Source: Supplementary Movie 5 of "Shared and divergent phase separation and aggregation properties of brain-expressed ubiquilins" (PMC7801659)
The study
The authors compare three closely related protein quality-control proteins, using purified fragments, transfected human cells and human brain tissue, and ask how each one assembles and how mobile it is within the bright spots (puncta) seen in cells.

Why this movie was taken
It accompanies the live-cell imaging of puncta in HEK-293T cells transfected with wild-type human ubiquilins fused to eGFP; this one shows eGFP-UBQLN2. The grey-level signal is taken to be eGFP, so brighter means more tagged UBQLN2. It is a single, very small crop (26 by 26 pixels, 100 frames). The paper's live imaging was done on a confocal microscope (40x water lens) about 24 h after transfection; that the same settings were used here is likely but not stated. No photobleaching is mentioned for this movie. The frame interval is not given. The legend gives a scale bar of 2.5 µm, which may not be legible at this size.

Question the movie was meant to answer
How do eGFP-UBQLN2 puncta in a living cell behave over time, in number, shape, position and relation to one another?

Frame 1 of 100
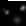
UBQLN2 has condensed here into at least three separate puncta within a patch of a living HEK-293T cell, and almost no eGFP signal shows between them, so at this display contrast the tagged protein looks strongly concentrated in the puncta. UBQLN2 is a shuttle: its UBL domain docks on the proteasome, its UBA domain binds ubiquitin on clients, and its central STI1 regions bind chaperones and clients and help the protein self-associate. In other work, these weak multivalent contacts let UBQLN2 separate into liquid-like droplets, which ubiquitin binding can dissolve. Overexpression after transfection probably favours assembly too.

The movie tests whether the puncta act as fluid bodies that drift, touch, fuse and round up, or as fixed, solid-like aggregates. Two puncta are compact and bright, about 0.5 to 0.6 µm across at half height. The third is dimmer at its peak but broader, about 0.8 µm; its summed signal exceeds the smaller bright punctum's and nearly equals the larger one's, so it is probably a large body partly out of focus rather than one poor in UBQLN2. One bright punctum has a faint extension on the side away from the others, and the other has weak signal beside it: possibly smaller neighbours, contacts or deformation. The puncta are close to the resolution limit, so their outlines cannot yet show whether they are liquid. One frame cannot reveal exchange or fusion; this is the starting arrangement to follow.

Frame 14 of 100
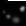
The UBQLN2 puncta are mobile and move partly independently, so they are not locked into one rigid aggregate. The smaller bright punctum has travelled fairly steadily toward the broad, dim one, closing roughly a third of the gap between them, while the large bright punctum only jitters around its starting place. A drifting cell would carry all of them together, so this is relative movement, probably diffusion through crowded cytoplasm, perhaps helped by flow or cytoskeletal pushing. Mobility alone does not make them liquid, because solid particles also drift.

The faint extension on the smaller punctum now stands clear as a separate, weaker punctum: it was probably a close neighbour, though a brief contact that broke cannot be excluded. It has shifted the same way, but less far.

The broad punctum and the large bright one have brightened modestly, through UBQLN2 recruitment or movement into focus. No puncta have fused; the approaching pair remains separate.

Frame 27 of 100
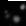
The UBQLN2 puncta wander, meet and part again without fusing. The smaller bright punctum drew a little closer to the broad one until about frame 18, then retreated, so its earlier approach was not sustained directed travel. The weak punctum swung toward this smaller one, away, and back until their edges now nearly touch, yet two peaks remain. Such reversals suggest confined, diffusion-like motion in crowded cytoplasm. Around frames 18 to 21 three puncta shifted the same way while the broad one barely followed, so local flow or cytoskeletal movement may add to it.

The large bright punctum also closely abutted a neighbour at the crop's edge, then appeared more separate. Close approach alone therefore has not visibly merged puncta; they may only have passed at different depths.

The broad punctum brightened while the smaller and large ones dimmed. Bleaching alone cannot explain opposite changes; movement through focus probably can, though UBQLN2 exchange remains possible.

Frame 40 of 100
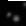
Two neighbouring UBQLN2 puncta have probably merged, the first candidate for liquid-like coalescence here. The weak punctum closed on the smaller one through frame 32; from frame 33 they formed one elongated, dim signal, which tightened into a single, brighter main peak by frame 37 and has stayed so to frame 40. If they are liquid, UBQLN2's weak contacts would let the two bodies join and surface tension would round them up. The smaller punctum's peak fell by more than half just before they met, but it broadened as it dimmed, so its summed signal fell only by about a tenth. The two puncta together held nearly as much signal before meeting as the single body holds now. That match favours pooled UBQLN2 over the loss of one punctum from focus, although two bodies aligned in depth would give the same total. The faint shoulder on the merged signal fits incomplete rounding or such overlap.

The large bright punctum, which earlier only jittered, moved away to the crop's edge and dimmed, probably by leaving the field and focal plane rather than dissolving. The broad punctum stayed nearly in place at similar brightness, so neither whole-cell drift nor general bleaching readily explains these changes.

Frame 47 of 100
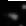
The broad UBQLN2 punctum has come into contact with the smaller one, but this is not yet fusion. The broad punctum did most of the travelling after frame 41; a dip still separated the two at frame 43, their signals joined by frame 45, and by frame 47 they look like one tapered body. The two centres nevertheless remain about 0.65 µm apart, and the smaller punctum has kept most of its signal. Two touching or overlapping bodies blurred by the microscope would look like this, as would the first bridge between droplets held by UBQLN2's weak contacts. If they are liquid, surface tension should next pull the centres together; image compression sharpens the taper, so its outline says little.

The earlier candidate still looks joined: the smaller punctum was rounder by frame 41. A very faint signal beside it could be part of its former neighbour that stayed separate, or coding residue.

The large punctum at the edge moved back inward and brightened, supporting displacement rather than dissolution. Another punctum entered at the opposite edge from about frame 42, probably by drifting in rather than assembling there.

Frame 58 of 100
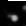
The contact seen at frame 47 did not become fusion: the tapered body resolved into two UBQLN2 puncta by frames 49 to 51, as their centres moved from about 0.65 to 0.9 µm apart and the signal between them fell to roughly 60% of the smaller punctum's peak. They had therefore probably touched, or overlapped at different depths, although brief joining followed by splitting cannot be excluded. Touching puncta evidently need not coalesce.

The pair then drew together at frame 54, parted slightly at frame 55 and were bridged again by frames 56 to 57. By frame 58 the larger punctum had become much brighter and fairly round, while the smaller one had faded to a faint stub at its side. Liquid-like merging or transfer of UBQLN2 into the larger body could produce this. However, the small punctum lost only about a fifth of what the larger one gained, so movement of the larger one into focus, or recruitment from the cytoplasm, probably contributes more.

The punctum at the crop's edge only jittered and dimmed slightly, so brightening was not general. The newcomer largely disappeared by frame 49, consistent with a brief drift through the crop.

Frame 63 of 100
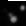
The small UBQLN2 punctum has not been absorbed: it stays beside the larger one, and by frame 63 is again a recognisable lobe joined by a narrow bridge of signal. At frame 61 the pair nearly blended into one tapered body, but the lobe re-emerged by frame 62, so this contact has not completed coalescence either. The two have swung around each other by about 30 degrees, keeping their centres roughly 0.7 to 0.8 µm apart except at frame 61. They could be loosely stuck or tethered, though independent jitter at this resolution could look the same.

A very faint separate punctum has appeared just beyond the lobe since about frame 58. It may be a remnant of the weak neighbour that seemed to merge earlier, or an unrelated punctum drifting into focus.

The larger punctum peaked at frame 59 and then dimmed steadily, without a matching gain in its neighbour. That reversal weakens the frame 58 suggestion of merging or UBQLN2 transfer and favours movement through focus, although loss to the cytoplasm remains possible.

The edge punctum moved inward and brightened from frame 60, so general bleaching does not explain the dimming. Faint signal remains on its outer side, probably a neighbour.

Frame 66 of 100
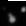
The small UBQLN2 punctum and its larger neighbour now share a wider neck of signal, but they still have not rounded into one body. The gap between them narrowed slightly at frames 64 to 65. By frame 66 the larger punctum had shifted by about 0.2 µm while the lobe stayed nearly in place, leaving a pear-shaped pair. A liquid bridge starting to fill would look like this, but so would two blurred bodies overlapping; the earlier re-separations favour loose sticking or overlap over committed fusion. If they are fused, something such as high viscosity is probably slowing their rounding.

The larger punctum brightened through frame 65, then dimmed again, which again suggests movement through focus rather than net UBQLN2 gain. Its comb-like outline at frame 65 is probably image compression, not a real deformation.

The edge punctum moved independently, sliding along the edge and slightly outward, and brightened a little. Signal from its outer neighbour now abuts it, without clear merging.

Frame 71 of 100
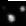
The small UBQLN2 punctum and its larger neighbour have drawn into one compact body, the strongest fusion candidate so far. The lobe still stood out at frames 67 to 68, shortened to a taper at frame 69 and a faint shoulder at frame 70, and was nearly gone by frame 71. Loss of the neck together with shortening along the pair's axis is what surface tension would do to two joined liquid droplets.

The joining is not proven, because the body is still slightly angular and has two uneven bright zones, the brightest on the side where the lobe was. That could be incompletely mixed UBQLN2, or the small punctum sliding above or below the larger one. The body also brightened sharply from frame 69, probably more than the dim lobe could supply, so movement into focus or recruitment probably contributes. Earlier pairs separated again, so persistence is the test.

The edge punctum moved inward, looked rounder and brightened only slightly, leaving its outer neighbour's faint signal behind.

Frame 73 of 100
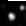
The joined UBQLN2 body has held together for two more frames, with no lobe re-emerging, so the fusion candidate survives a first, short persistence test. Its angular outline smoothed by frame 73 and the second bright zone blended into a gradient, as expected if surface tension is rounding a merged droplet. However, the body is still egg-shaped, and its peak on the former lobe's side grew brighter instead of evening out. Simple mixing of UBQLN2 should reduce that contrast, so the small punctum may instead lie above or below the larger one, adding its signal there; a change in focus could also contribute.

The joined body, the edge punctum and a very faint punctum on the opposite side all shifted the same way by roughly one to two pixels. This shared step probably reflects cytoplasmic flow or whole-cell or stage drift, not independent diffusion. The edge punctum stayed compact at similar brightness. A faint signal appeared at another border in frame 73, possibly a punctum drifting in.

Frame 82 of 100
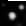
The joined UBQLN2 body has now stayed single for nine more frames, so this is the best-supported fusion candidate in the movie. Its bright peak on the former lobe's side spread and faded through frames 75 to 76, and from frame 77 the signal was nearly even across a smooth oval. The body's summed signal did not fall during this levelling; by frame 82 it was about a tenth higher than at frame 73. Spreading of UBQLN2 within a merged, fluid droplet would even out the signal without losing any, whereas departure of the small punctum from focus should have lowered the total. Overlap at the same focus is still possible, and the body remains slightly elongated, about 1.1 to 1.2 times longer than wide.

A tiny nub stands on a different side from the former lobe at frame 82. It is probably image compression, so it is not evidence of splitting.

The edge punctum moved slightly inward without marked brightening, and its own signal stayed nearly constant. The faint newcomer became clearer at frames 77 to 79, then dimmed but lingered at the border without reaching the joined body.

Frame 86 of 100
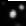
The joined UBQLN2 body stays in one piece, with no sign that the small punctum has separated again. The nub was gone by frame 83. The signal looks patchier at frames 84 to 85, and a dimmer cap stands at one end at frame 86. These irregularities are small: the patches differ by only about 5% of the peak, little more than in the edge punctum, and the cap leaves the body no longer than at frame 84. Image compression could make most of this, so it says little for or against mixing inside a fluid droplet.

The steadier feature is a slight elongation, about 1.2 times longer than wide, and its long axis has turned since frame 82. That fits an incompletely rounded droplet, or a pair of stuck bodies, tumbling in the cytoplasm. The body dimmed by about a tenth at frames 84 to 85 and partly recovered, probably through focus.

It moved by about 0.25 µm, narrowing its gap to the edge punctum, which only jittered at similar brightness. This was therefore mainly local movement, probably diffusion or cytoplasmic pushing, rather than whole-cell drift.

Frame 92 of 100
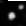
The joined UBQLN2 body remains single, now about 20 frames after its lobe disappeared, and it shows no lasting split. The frame 86 cap shrank to a faint rim over the next two frames and was gone by frame 89, so it gives no sign of the small punctum separating again.

The body stays a slight oval and is, if anything, a little rounder: its length exceeds its width by about a fifth at frame 88 and a tenth at frames 91 to 92. Slow relaxation of a viscous droplet would do this, but so would an oval body turning its long axis away from the viewer. Its squarer sides at frame 91 lie along image-compression blocks, so they are not evidence of a soft droplet changing shape. Persistence supports lasting association, not fluidity.

The body brightened modestly to frames 90 to 91 and then dimmed, probably by passing through focus. It also moved about 0.25 µm away from the edge punctum, reversing its earlier approach, while that punctum shifted only slightly. The two faint puncta dimmed at their separate borders, so these movements are mostly independent rather than whole-cell drift.

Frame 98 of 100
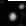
The joined UBQLN2 body stays single, now about 27 frames after its lobe disappeared, and its shape holds steady. It remains between about 1.1 and 1.2 times longer than wide through frames 93 to 98; the small corners that come and go are within what image compression produces, so they show neither repeated deformation nor recovery. A nearly round, stable outline is what a merged droplet should settle into, but a compact solid or two closely packed bodies would look the same at this resolution.

The body drifted about 0.2 µm while the edge punctum moved less, keeping a clear gap, so neither has captured the other. Both dimmed modestly, but a faint punctum at the opposite border brightened through frame 95 before fading, so bleaching alone does not explain all the changes. The other faint punctum stays near its own border.

From about frame 96 a broad, very faint signal moved in from the near border toward the space between the body and the edge punctum. It is probably another punctum arriving from outside the crop, well out of focus.

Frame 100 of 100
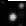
The joined UBQLN2 body ends the movie as a single punctum, about 29 frames after its lobe disappeared, and it is now close to round, about 1.1 times longer than wide. The dim taper at frame 100 on the side facing the edge punctum is slight and does not lengthen the body, so it is not evidence of budding. The body brightened at frame 99 and partly dimmed again while the edge punctum slid about 0.15 µm outward, widening their gap; focus changes and independent jitter probably explain this. The broad, very faint newcomer brightened a little between them without clearly touching either, and the other faint puncta remain at the borders.

Overall, the UBQLN2 puncta are mobile and often touch and separate, with one lasting association that slowly rounded. That fits slow or occasional coalescence of soft condensates, but sticking or overlap in depth remains possible. Exchange of UBQLN2 with the cytoplasm would need photobleaching to test.

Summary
UBQLN2 shuttles ubiquitin-tagged clients to the proteasome. In other work its weak, multivalent self-contacts let it condense into liquid-like droplets. In this HEK-293T cell, eGFP-UBQLN2 sits in a few bright puncta throughout, roughly 0.5 to 0.8 µm across, with little signal between them at this contrast. The frame interval is unknown, so times are frame numbers.

From frames 1 to 27 the puncta wander, approach and retreat partly independently. From frame 33 two small ones form one signal, compact by frame 37, whose total nearly equals the sum of the two, so they have probably merged. The broad punctum touches the smaller one at frames 45 to 47, separates by frames 49 to 51, then meets it again and keeps it as a lobe through frame 68. That lobe shortens and has nearly gone by frame 71. The joined body stays single to frame 100, slightly oval at first and nearly round at the end. The broad punctum's signal had already about doubled before this joining, probably largely by moving into focus, and the joined body reaches three to four times the starting value.

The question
The movie answers this partly. It clearly shows that the puncta move relative to one another, and that touching need not end in fusion (frames 45 to 51). Number changes through contact, separation and passage across the borders or focal plane; I saw no clear assembly or dissolution. The published legend calls this movie fusion, and two events fit: the small pair at frames 33 to 37, and the larger pair, whose centres close from about 0.7 to 0.4 µm over frames 67 to 71 and which then stays joined. The joined body keeps its total as its bright spot evens out and becomes slowly rounder, from about 1.3 to 1.1 times longer than wide. Fusion is still not proven: the puncta span only a few pixels, depth is unresolved, overlap would also preserve the total, and finer changes of outline are within compression noise. In the study's UBQLN4 fission movie, a single-looking elongated body later parted into two. Internal mobility is untested here; in other work GFP-UBQLN2 granules in HEK293 cells recover after photobleaching (PMC10933299), and UBQLN2 inclusions in neuronal cells move and combine (PMC4628361).

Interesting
First, two puncta stayed close for many frames before joining. Another UBQLN2 movie from this study shows a similarly long contact before joining, while a third shows joining within a few frames. A surface layer, high viscosity or bound clients might delay fusion, or the puncta may only have overlapped. My confidence is moderate that the delay is real and low about its cause. Fast three-dimensional imaging at higher resolution, with two differently tagged UBQLN2 pools, would separate fusion from overlap.

Second, the joined body gained about twice the signal that the dim lobe could supply. It may recruit UBQLN2 from the cytoplasm, but focus could explain much of this, because its brightness also rose and fell by a third or more around frames 55 to 63 without any joining. My confidence in recruitment is low. Integrated intensity through full z-stacks, with photobleaching recovery to measure exchange, would test it.

Third, the pair swung around each other by about 30 degrees at nearly constant spacing around frames 58 to 63, and several puncta stepped together near frame 73. A sticky bridge or shared cytoskeletal scaffold could explain the first; flow or stage drift could explain the second. My confidence is low. Tracking with a fixed reference marker, before and after cytoskeletal disruption, would help.

